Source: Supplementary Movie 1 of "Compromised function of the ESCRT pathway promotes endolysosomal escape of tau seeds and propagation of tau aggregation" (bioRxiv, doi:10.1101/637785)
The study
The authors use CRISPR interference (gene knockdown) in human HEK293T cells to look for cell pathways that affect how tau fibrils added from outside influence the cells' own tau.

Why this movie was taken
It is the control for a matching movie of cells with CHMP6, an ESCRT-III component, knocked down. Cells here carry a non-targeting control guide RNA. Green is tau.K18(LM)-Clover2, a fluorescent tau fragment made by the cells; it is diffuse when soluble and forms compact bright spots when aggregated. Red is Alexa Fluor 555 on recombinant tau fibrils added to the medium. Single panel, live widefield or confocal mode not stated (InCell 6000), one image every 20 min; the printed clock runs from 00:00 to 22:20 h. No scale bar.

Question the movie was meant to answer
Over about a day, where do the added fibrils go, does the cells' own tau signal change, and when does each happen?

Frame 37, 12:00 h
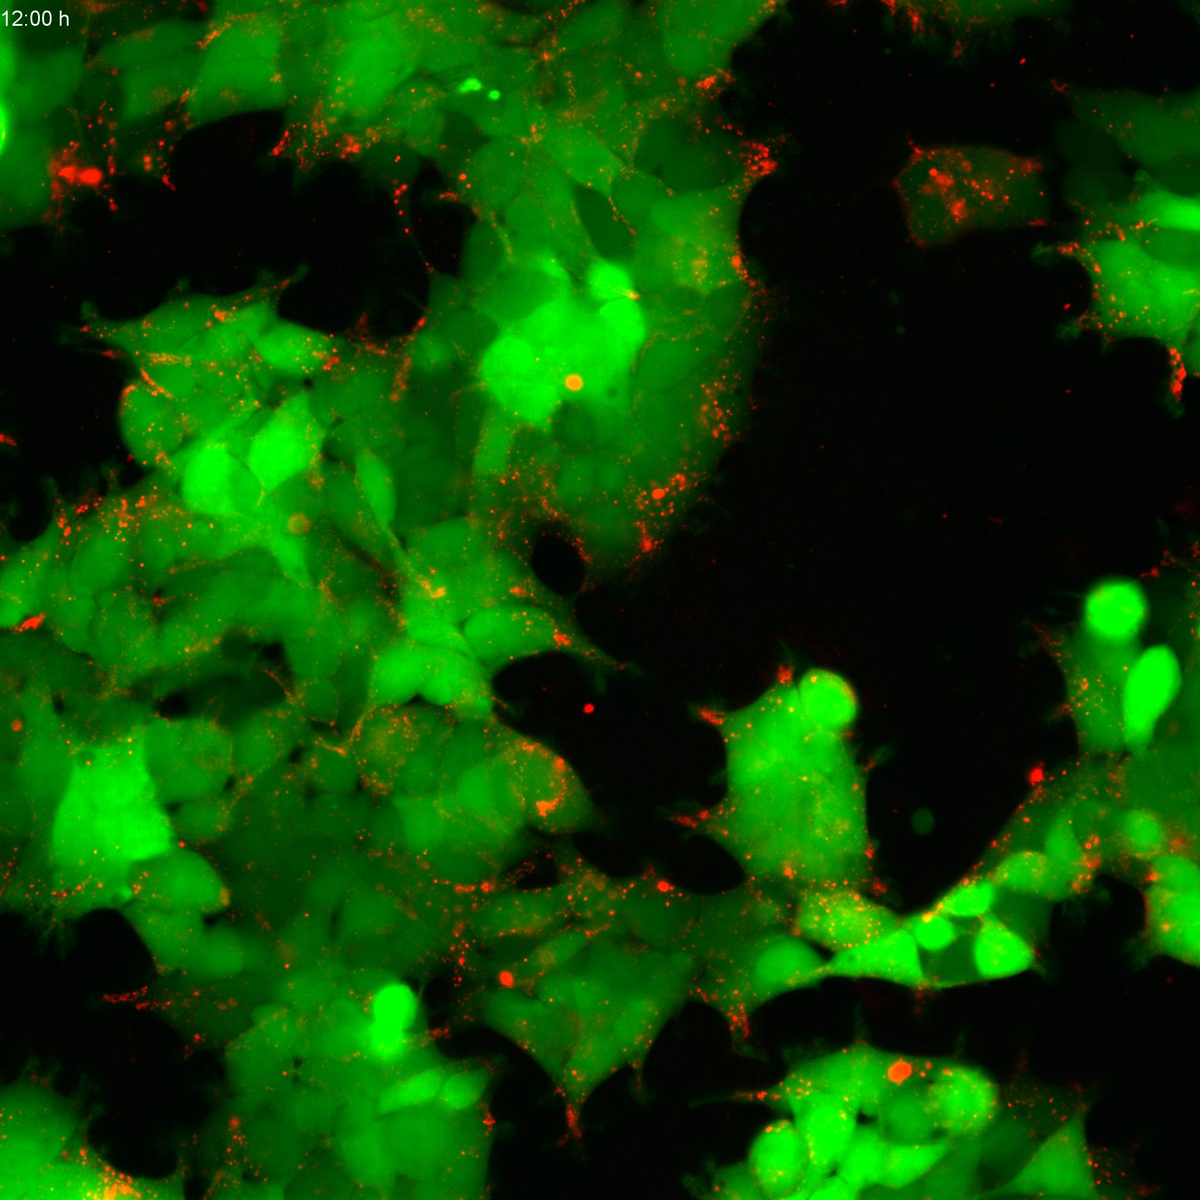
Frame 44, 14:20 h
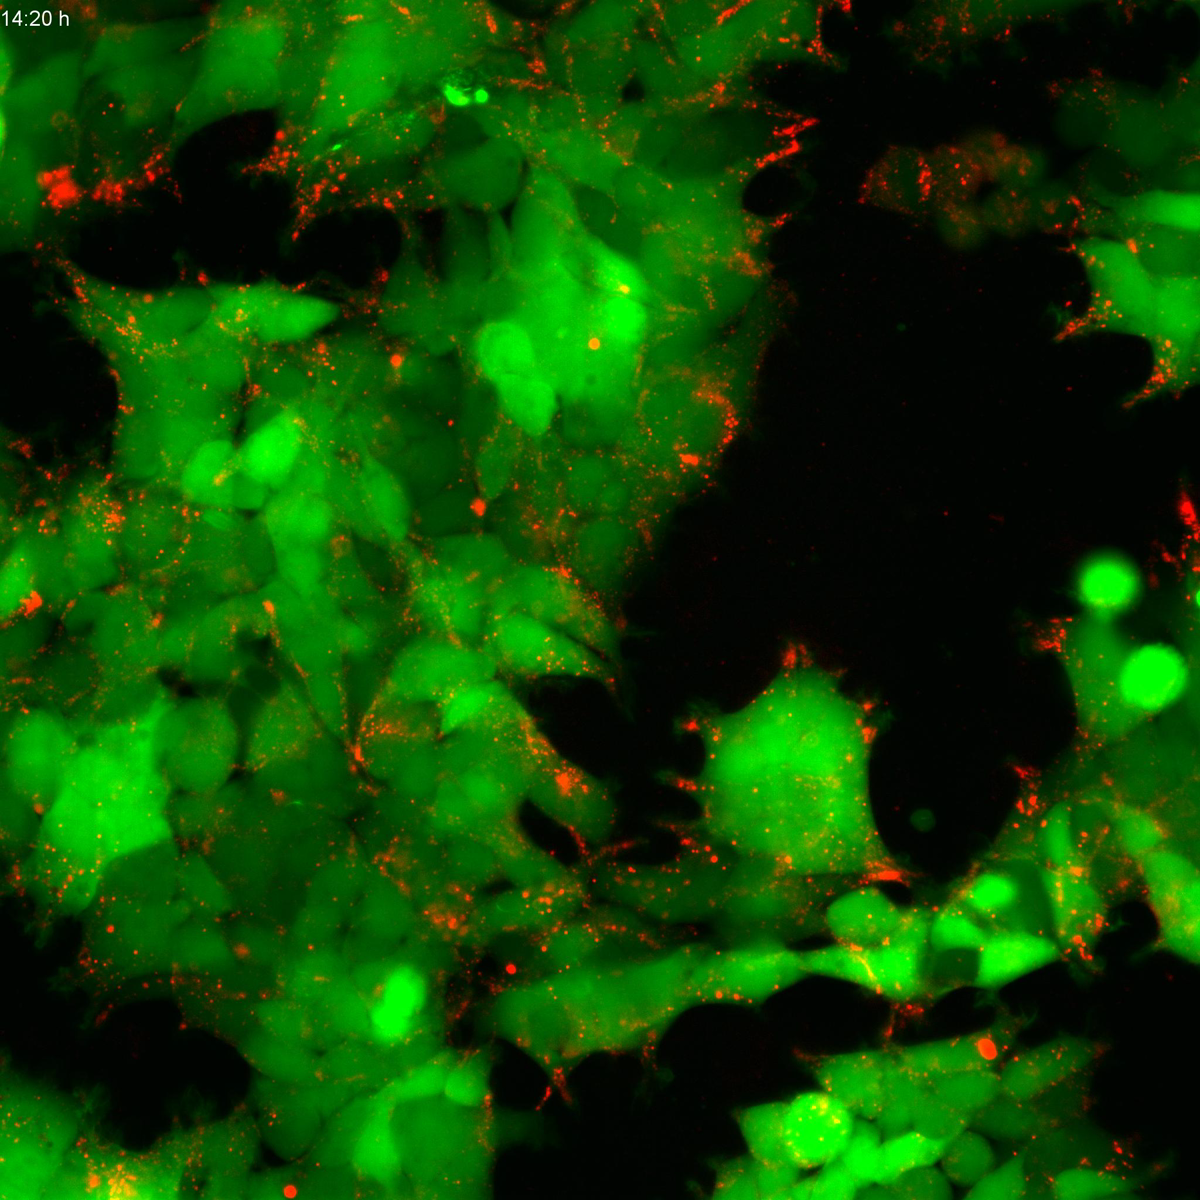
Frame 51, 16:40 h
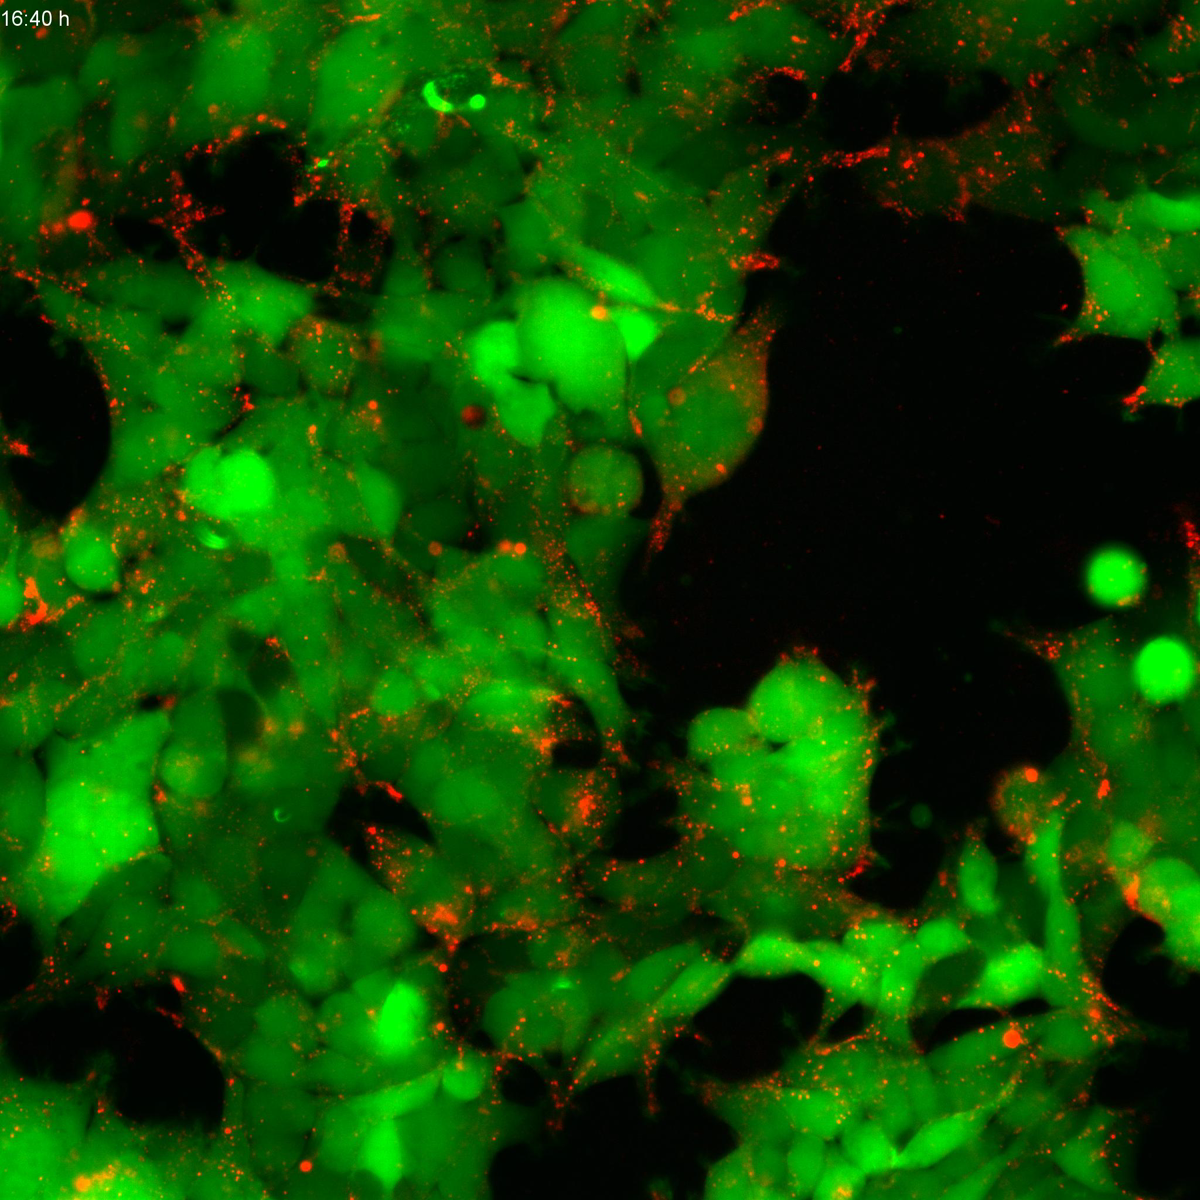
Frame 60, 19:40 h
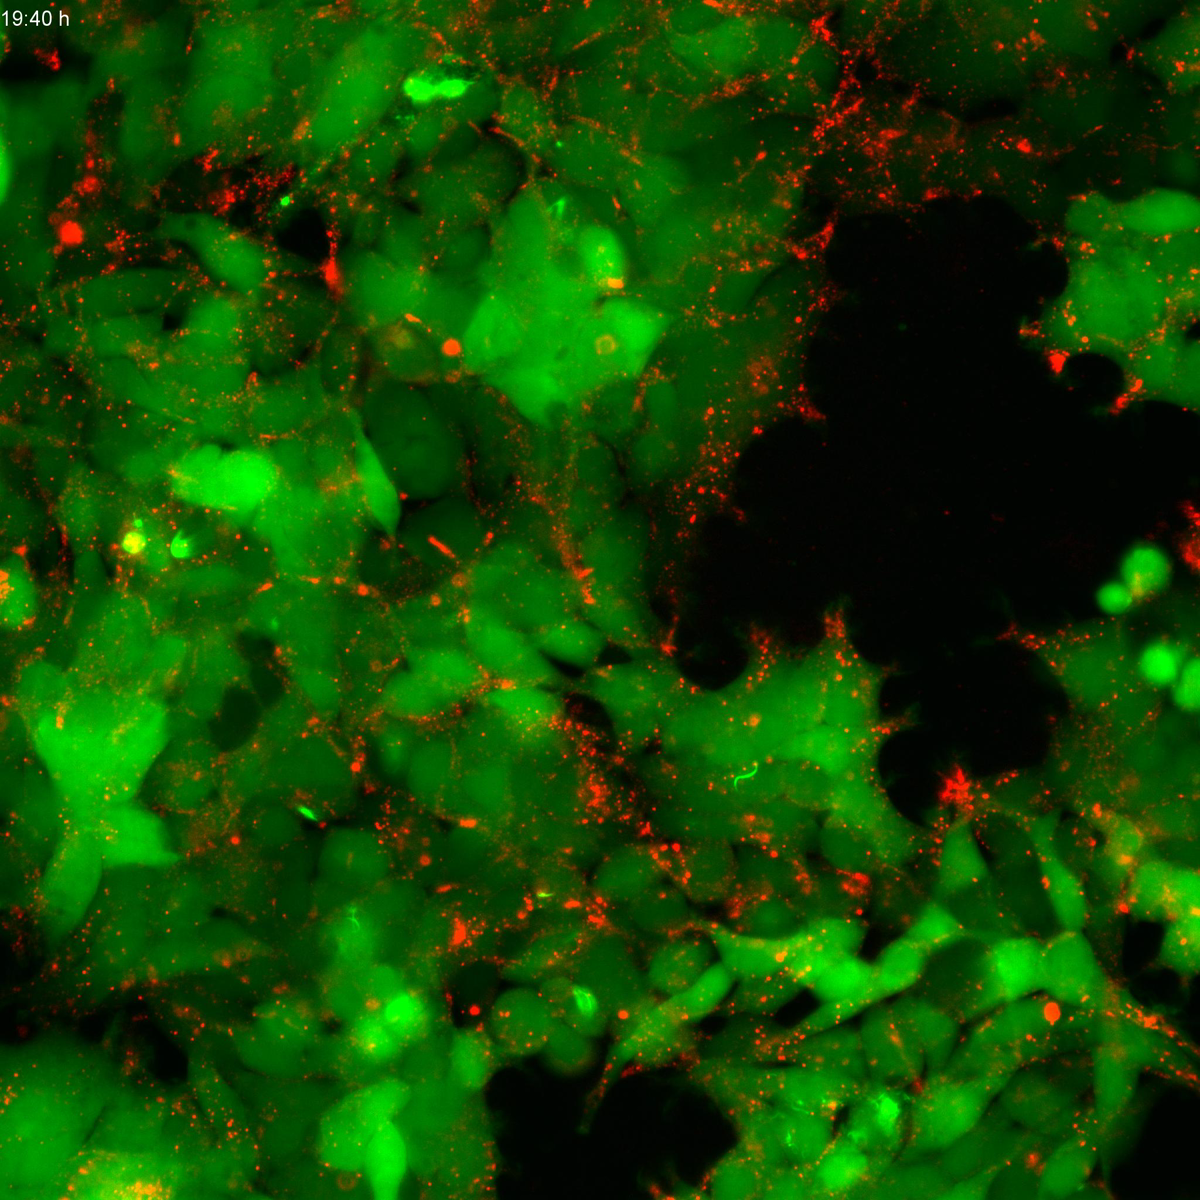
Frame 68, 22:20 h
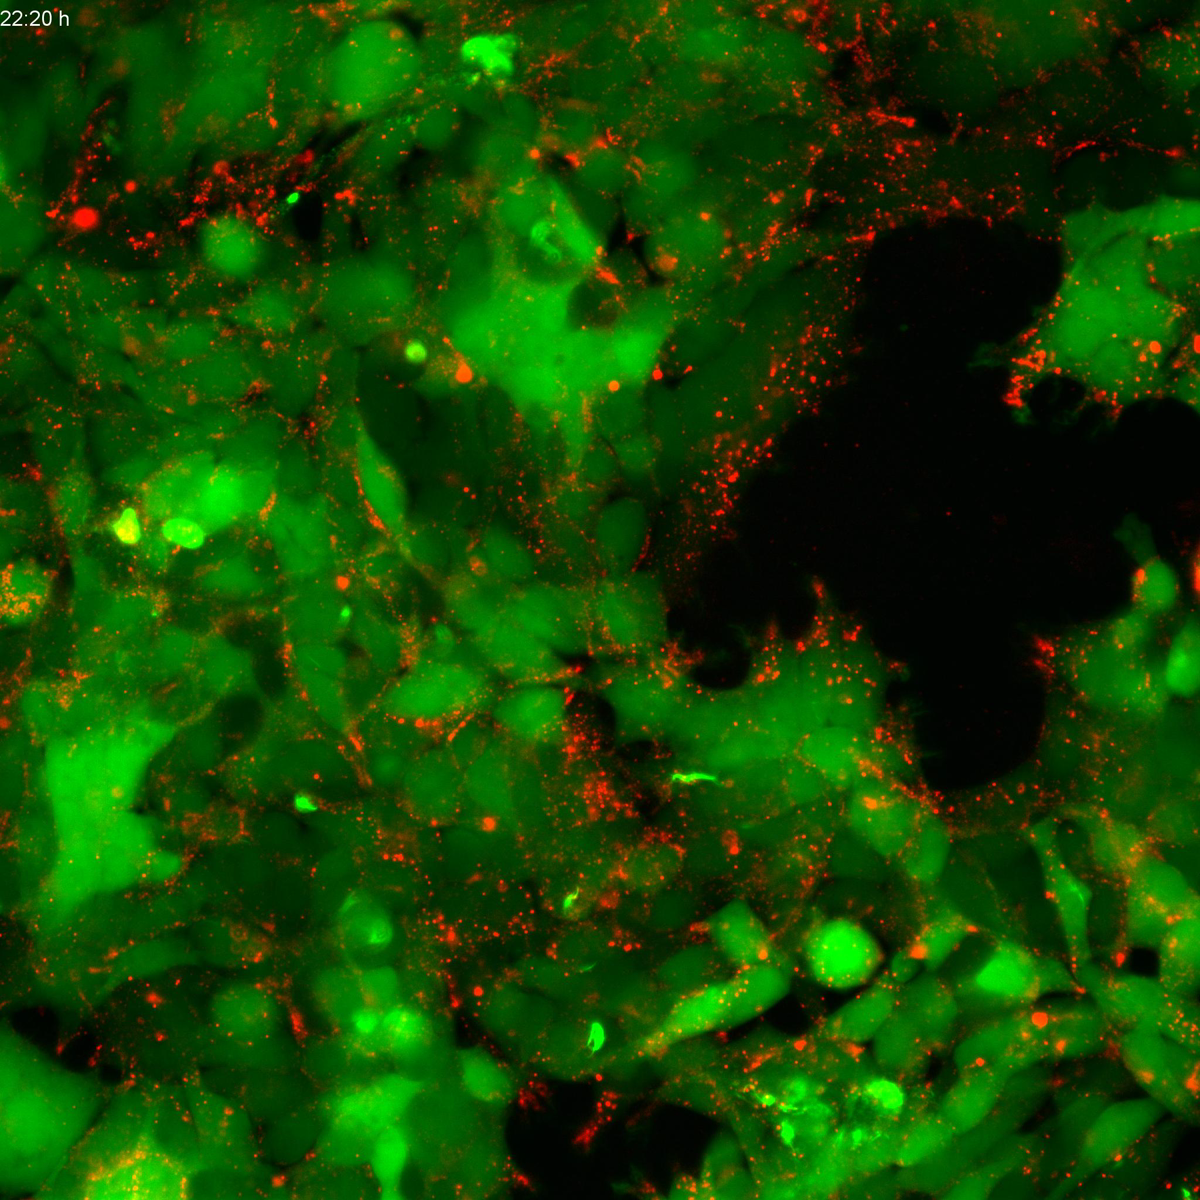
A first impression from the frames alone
A curved Clover2 thread straightens, thickens and forks, then gains a row of fibril puncta. Seen: the thread is absent at 18:00 h and present at 18:20 h. It bends and turns, then straightens into a bar with forked ends. Alexa 555 puncta lie along it only from about 20:40 h. Inference: a flexible fibril bundle may stiffen as it adds reporter or bundles laterally. The late puncta would then be fibril-carrying vesicles or escaped fibrils docking on an existing aggregate, not the seed that started it. That order, cellular bundle first and visible added fibril second, is the reverse of simple seeding and is not explained by the background. Vesicles pushed aside or crowded by a rigid bar are the plain alternative.

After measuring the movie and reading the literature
A growing tau thread later meets added fibrils
In one control cell a thread of the cell's own tau doubles in visible length over four hours and spots of the added, dye-labelled tau overlap one half of it only later, an order clear in two of six followed aggregates; but the thread was already there, out of focus, more than an hour before it was said to appear, so what started it was not seen.

Did a thread of cellular tau form first, stiffen, and only then collect added fibrils?

What counts against it comes first. The thread was not born at 18:20. A blurred patch of excess green is in the same place from about 17:00, and at 18:00 holds more signal than the sharp thread does at 18:20. It came into focus; whatever seeded it was not seen. Thickening cannot be separated from clipping, since a line of fixed width that brightens past the ceiling would look about as wide. Straightening depends on the first two frames. An added-fibril spot is at one tip by 19:20-19:40, before the stated 20:40. The tests that would settle mechanism, depth and a membrane or damage marker, cannot be run on this file.

What stands: the thread is real, bends and turns, doubles in visible length from 21 to 42 px, gains at least five-fold in reporter signal, and ends as a frayed bar. It carries no red excess at 18:20-19:00. From 20:20 red on it exceeds randomly placed nearby copies in 7 of 7 frames, which are not independent. Copies rotated about its own centre are beaten in only 1 of those 7, and separate puncta are in excess in 3 of 7. Colour-compression spill is roughly a tenth of the red. The puncta favour one half and shift along it.

Does it generalise? With the same random-copy test on five other thread-like or bundled aggregates in this movie, one (D) shows clear late red, which is lost again at the end; one (C) is ambiguous because red overlapped it earlier; one (F) is marginal; two (A, B) grow with no red excess. So green first and red later is clear in 2 of 6. Other movies did not test it: S2 was not tracked object by object, and S4 has no tau reporter.

The simplest account is a seed below detection, growth from soluble reporter, and contact or overlap with crowded fibril-loaded endolysosomes, where the paper places most control fibril (Fig. 4C; S4). This fits simple seeding and does not reverse it. Docking of escaped fibrils is possible but untested.

The paper states that fibrils reach control cells long before aggregates form, and Fig. 3C pictures thread-like control aggregates. Fig. 4A stops at 16 h. Nearest known is PMC8046968, where gold-labelled synuclein seeds mark only one end of a cellular fibril. What is left is a caution from few cases: overlap of added and cellular tau at an end point need not mark the seeding site.

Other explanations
1. Chance overlap in projection, in different planes (about 12%). For: one plane, crowded red, own-centre rotations beaten in only 1 of 7 late frames; D's overlap disappears. Against: nearby random copies beaten in 7 of 7.
2. Escaped fibrils dock on or join an existing bundle (about 12%). For: focal thread and D. Against: A and B, shifting positions, most control fibril in LAMP1 compartments, no measurable galectin damage by fibrils in controls (Fig. 4E).
3. The fibril seen at a tip seeded or promoted it (about 11%). For: tip distance 1-2 px at f59-60. Against: thread material already present about two hours earlier, and no red on it at f56-58. A seed during the defocused hours cannot be excluded.
Not competing for the cause: colour spill or Clover bleed-through is rejected for the puncta (red-free bright B). Stiffening is not established.

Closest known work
Nearest: PMC8046968 (opened). Gold-labelled alpha-synuclein seeds give GFP-synuclein fibrils with gold at one end only, in inclusions mixed with lysosomes and vesicles. Same: label-poor cellular fibril, tiny seed, organelles among fibrils. Differs: synuclein, electron tomography, no time order. Left as new: only the live order in 2 of 6 tau aggregates.
PMC13277937 (opened): K18-clover astrocytes, labelled tau fibrils, new cytosolic fibrils next to intact lysosomes by cryo-ET; static.
PMC13691994 (opened): live growth of seeded tau inclusions in neurons, filaments to bundles over days in fixed cells; seeds not labelled.
PMC8357826 (opened): tau seeding, no such order in the passages found. PMC13671035 (opened): searched words gave no match, so not assessed. Other hits seen only as openings.

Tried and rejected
Birth at 18:20: rejected, precursor from about 17:00. Red only from 20:40: rejected, tip contact from 19:20 and excess from about 20:00-20:20. Colour spill: rejected as the source of puncta. Drift of focus or global red over f56-68: too small. Physical thickening: not separable from clipping. Stiffening: trend depends on the first two frames. Late red as a general rule: not upheld, 2 of 6 clear, 1 ambiguous, 1 marginal, 2 without. Automated census of elongated objects in S1 and S2 picks up cell edges; counts not used.

